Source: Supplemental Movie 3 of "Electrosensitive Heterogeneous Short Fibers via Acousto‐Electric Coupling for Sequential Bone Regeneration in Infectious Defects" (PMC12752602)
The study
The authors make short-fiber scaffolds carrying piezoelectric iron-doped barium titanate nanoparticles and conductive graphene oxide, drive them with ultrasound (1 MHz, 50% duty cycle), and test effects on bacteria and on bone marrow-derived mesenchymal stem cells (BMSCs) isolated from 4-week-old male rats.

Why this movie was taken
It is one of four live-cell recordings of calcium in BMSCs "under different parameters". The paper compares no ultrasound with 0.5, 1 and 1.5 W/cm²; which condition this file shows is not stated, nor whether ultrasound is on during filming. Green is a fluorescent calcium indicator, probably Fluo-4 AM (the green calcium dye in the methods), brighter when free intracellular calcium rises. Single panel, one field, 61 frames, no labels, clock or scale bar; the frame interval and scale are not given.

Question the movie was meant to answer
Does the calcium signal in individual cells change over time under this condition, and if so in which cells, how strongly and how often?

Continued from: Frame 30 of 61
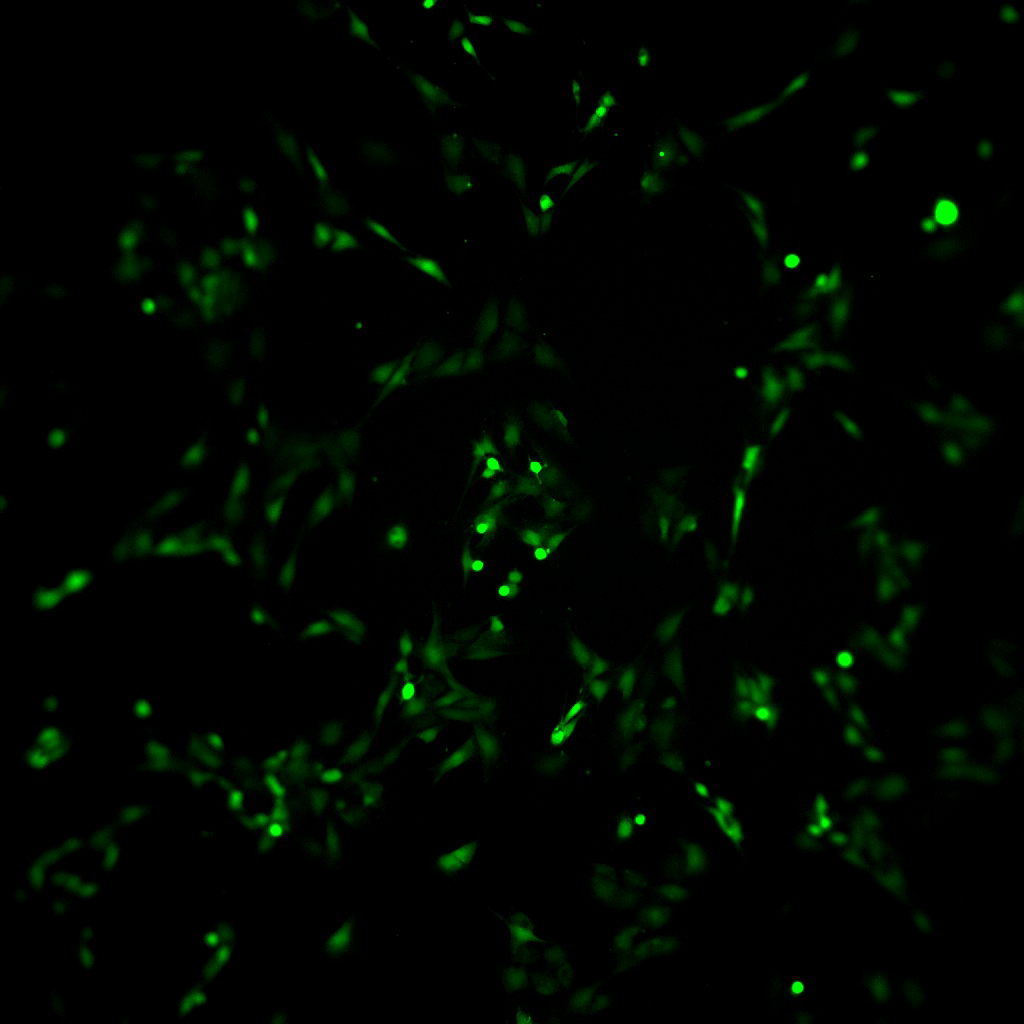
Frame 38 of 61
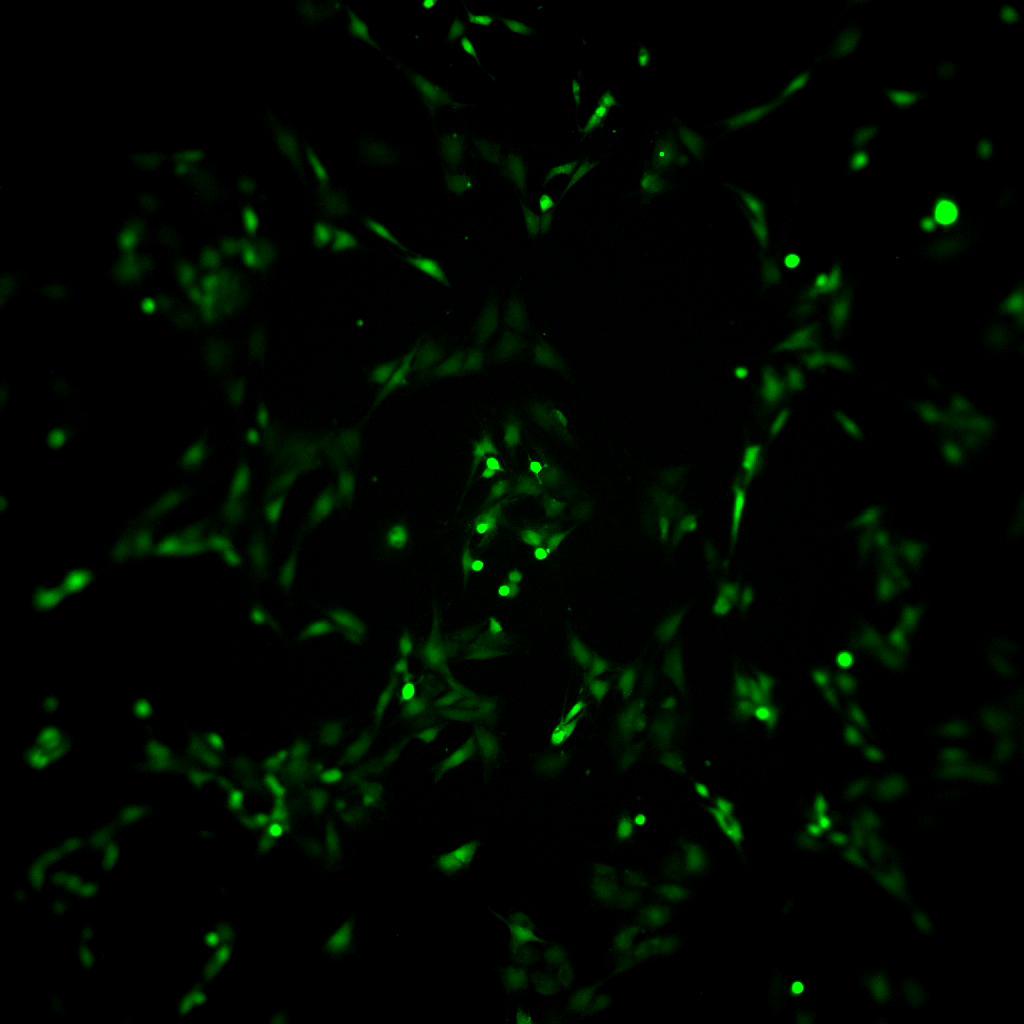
Calcium transients continue in separate stromal cells. A dim spread cell toward the top of the field climbs to a peak at frame 35, roughly 1.5 times its level at the start of this stretch of rise, and recovers most of the way by frame 38. In the isolated pair below the central clusters, only one half rises, by more than a quarter around frames 37–38, while the other half stays flat. Both halves rose early in the film, so a seam between two cells that signal separately, or only weakly together, explains them better than one cell.

The retracted cell below the central cluster finishes drawing into a small wedge with a pointed upper end by about frame 33, then creeps only slightly farther and keeps its brightness. Brightness that lasts as long as the compact shape fits concentrated dye and overlap with the neighbour better than a brief transient, though sustained calcium driving contraction remains possible. The other active cells fire without changing shape, so signalling and retraction need not go together here.

No wave or field-wide response appears.

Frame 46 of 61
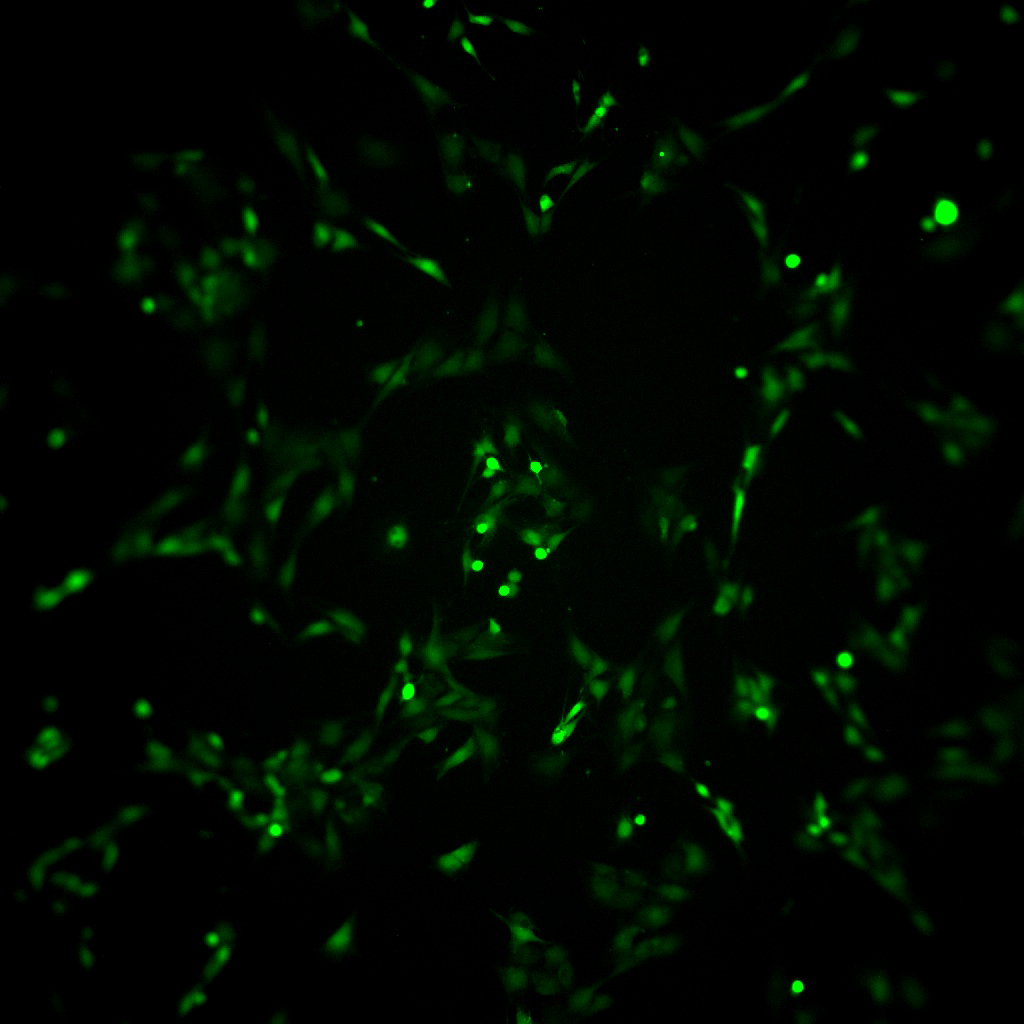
A few stromal cells repeat their calcium transients against an otherwise quiet field. The small oval cell low on the left rises briefly again at frame 40, its third flash, and the dim cell in the strand above the central cluster peaks for a third time near frame 42. A spindle cell in the arc on the right is also high at frame 40. The responding half of the isolated pair is back at baseline by about frame 43. Such irregular repeats fit store release, clearance and refilling; their rate in real time is unknown.

The retracted cell below the central cluster remains a small, pointed wedge, neither respreading nor rounding up fully. Its lasting brightness still fits dye concentrated in a thicker body over its faint neighbour better than a transient, although sustained calcium is not excluded.

The cell-free substrate around the central cells grows hazier, and faint cells there look clearer with it. Because bare areas brighten too, that slow gain is not evidence of calcium entry; illumination or encoding drift is likelier. The short rises stand out because they reverse while the haze keeps growing.

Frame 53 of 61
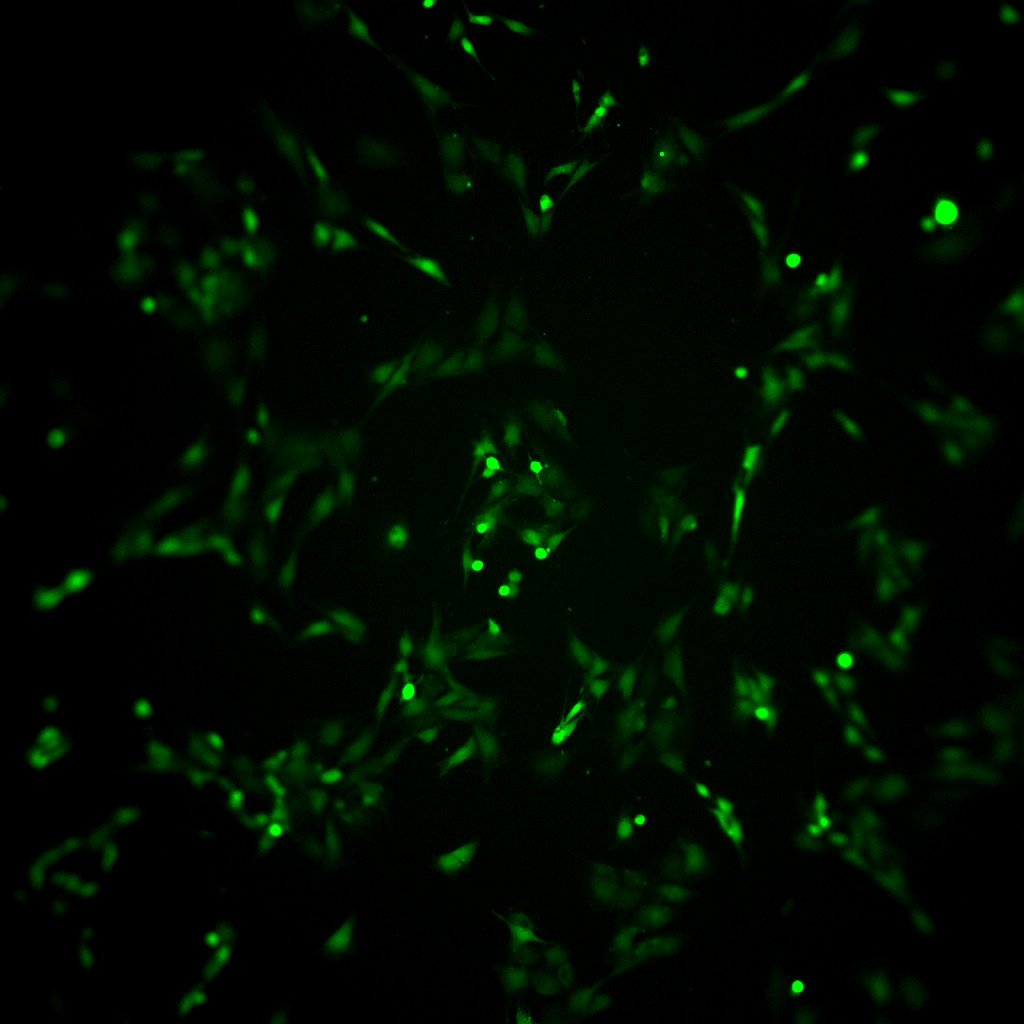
The round cell high on the right rises again, peaking at frame 52 about an eighth above its level at the start of this stretch, its third clear rise of the film though weaker than the first two. A cell in the strand right of and below the central cluster, which had been brightening slowly, crests at frame 48 and eases off. Both keep their shape, and neither passes a signal to the cells it touches. Smaller repeats could mean partly refilled stores or less trigger; the dye alone cannot say.

The retracted cell below the central cluster keeps its small wedge shape and its brightness, so it has probably neared a new balance between contractile tension and its remaining adhesions. It shows neither the full rounding expected of detachment nor the dye loss expected of membrane rupture.

The haze over bare substrate around the central cells deepens further, and faint cells there gain signal with it, so such shared, slow gains cannot count as calcium entry. A sustained calcium increase smaller than this drift would be hidden.

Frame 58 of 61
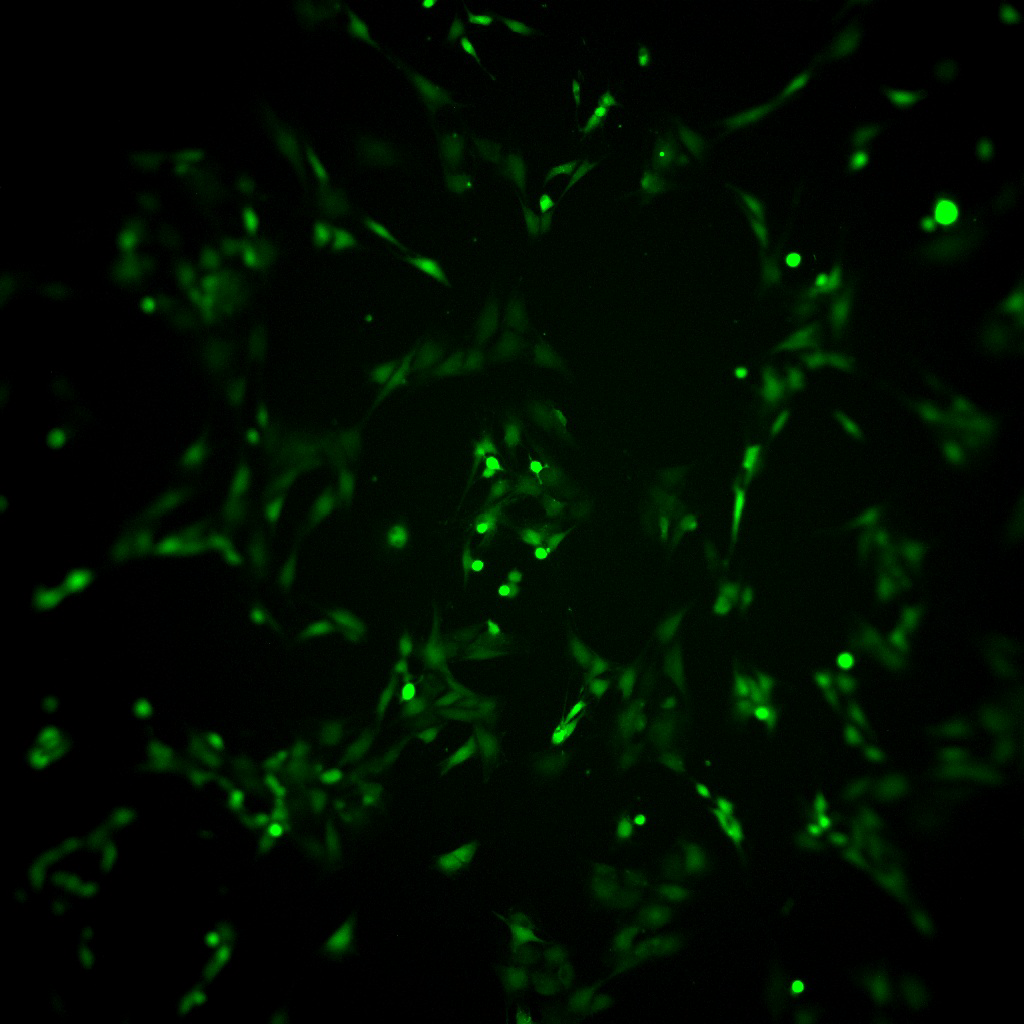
A stromal cell in the small cluster low on the right begins a strong calcium rise: it gains about a third from frame 54 to 58, while the cells pressed against it do not follow. A rise confined to one cell within a touching group points to a local trigger, with little or no passage of signal through contacts. The small oval cell low on the left flashes at frame 54 and again at frame 58, closer together than its earlier repeats, so its firing is irregular.

Most other cells, including the elongated, brighter ones in the strand right of the central cluster, show no transient, and calcium entry and removal probably remain balanced in them.

The retracted cell below the central cluster keeps its compact body, brightness and pointed upper end, with no respreading and no sign of recovery. The haze over bare substrate still deepens, so small gains in dim cells near it cannot be counted as calcium entry; the rise in the cluster low on the right is several times larger than that drift.

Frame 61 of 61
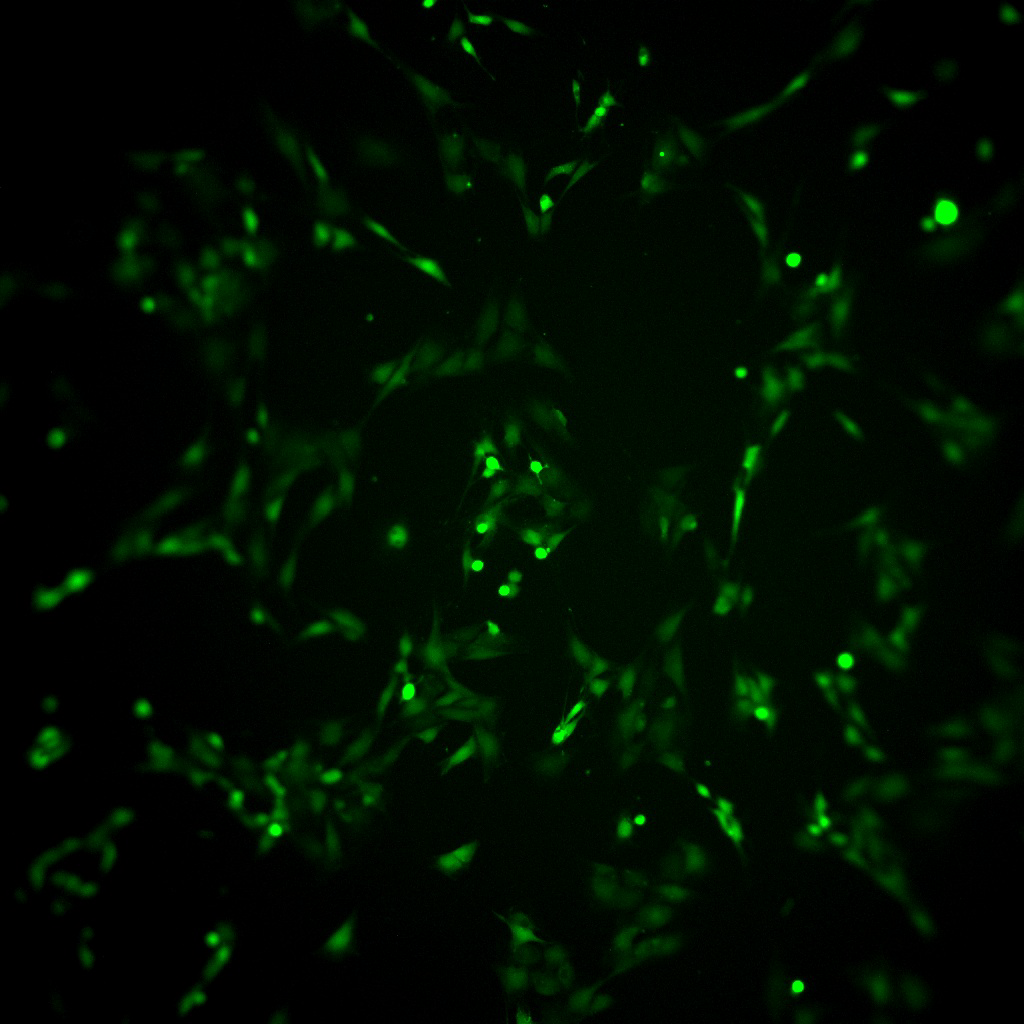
The stromal cells end the recording with a calcium transient still resolving: the cell in the small cluster low on the right peaks at frame 59 and loses about a quarter of its signal by frame 61. Its neighbours do not follow, and the background does not fall with it. The retracted cell below the central cluster keeps its small pointed wedge, with no respreading or dye loss.

Over the whole film, roughly 30 of about 240 cells show a rise of at least a quarter over their own quiet level, many of them early and others scattered to the end. Some rises last two to eight frames, others drift up and down more slowly, and a few cells fire two to five times. The rest stay quiet. In other work, mesenchymal stem cells oscillate spontaneously, some cells and not others (PMC4203723), so this patchy activity does not by itself show an ultrasound response. Saturated round cells, rises under the shared haze and spikes shorter than a frame would be missed, so the ultrasound condition remains undetermined.

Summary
Rat bone marrow stromal cells keep resting calcium low by balancing entry and store leak against pumping into the endoplasmic reticulum and out of the cell. In other work, mesenchymal stem cells also fire spontaneous transients built on IP3-driven store release and store-operated entry (PMC5397732). Here most cells stay quiet, but a scattered minority produces transients. A spindle cell above and to the left of the central cluster peaks at frame 5, another at the top of the field at frame 10, and a cell low on the right at frame 59. Each recovers at least in part without moving, and several cells repeat. No wave crosses the field.

One cell below the central cluster retracts from frame 25 and remains a bright, pointed wedge. Concentrated dye and overlap with a faint neighbour explain most of its brightening. Faint cells and bare substrate also brighten to about frame 4, dim together to about frame 21, then brighten together to the end, probably through illumination or encoding drift. Real times are unknown.

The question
Yes, calcium signal changes over time in some cells. With drift shared by nearby cells removed, roughly 30 of about 240 cells (about one in eight) rise at least 25% above their own quiet level for two frames or more. Most peaks lie between 25% and 90%; the largest, a one-frame flash at frame 5 in the arc on the right, roughly doubles its signal. Percentages are approximate because the darkest display levels are clipped for much of the film. About half of these cells are already high or peak within the first seven frames, and the rest are spread to the end. Many fire once. Others repeat: the small oval cell low on the left near frames 8, 28, 40, 54 and 58, the round cell high on the right at 16, 24 and 52, and a dim cell above the central cluster at 8, 26 and 42. Rates per minute cannot be given.

By the same measure, the companion films show none (Movie 2), about one cell in fifteen (Movie 4) and about one in six (Movie 1, where many cells also move). Because no film's dose is stated and each shows one field, ultrasound's effect cannot be judged. Saturation hides changes in the brightest round cells, and slow rises smaller than the drift are lost.

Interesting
1. The isolated body below the central clusters is split by a dark seam. Both halves rise by frame 7, one slightly ahead; later one half blips alone near frame 23 and the other peaks alone near frame 37. They are probably two abutting cells that signal mostly separately. A membrane dye, plus dye transfer and a gap-junction blocker, would show whether the early lag was a relay.

2. The cell below the central cluster retracts while its neighbours stay spread (frames 24 and 33). It may be losing adhesions through actomyosin tension; its cause is not visible. Many cells fire without changing shape, so calcium rises do not generally trigger retraction here. A ratiometric dye with a volume marker, plus myosin inhibition or calcium chelation, would separate contraction from signalling.

3. A spindle cell at the lower edge of the stellate group below the central cluster shifts its bright body toward that group and brightens along its forward part between frames 7 and 61. Its tail end changes little from frame 22 to 46. It may be crawling slowly; membrane labelling and longer tracking would test this.

4. The early crowding of rises could be a response to a stimulus, to handling or to the start of illumination, or chance. Recording a baseline before a marked ultrasound onset would decide.

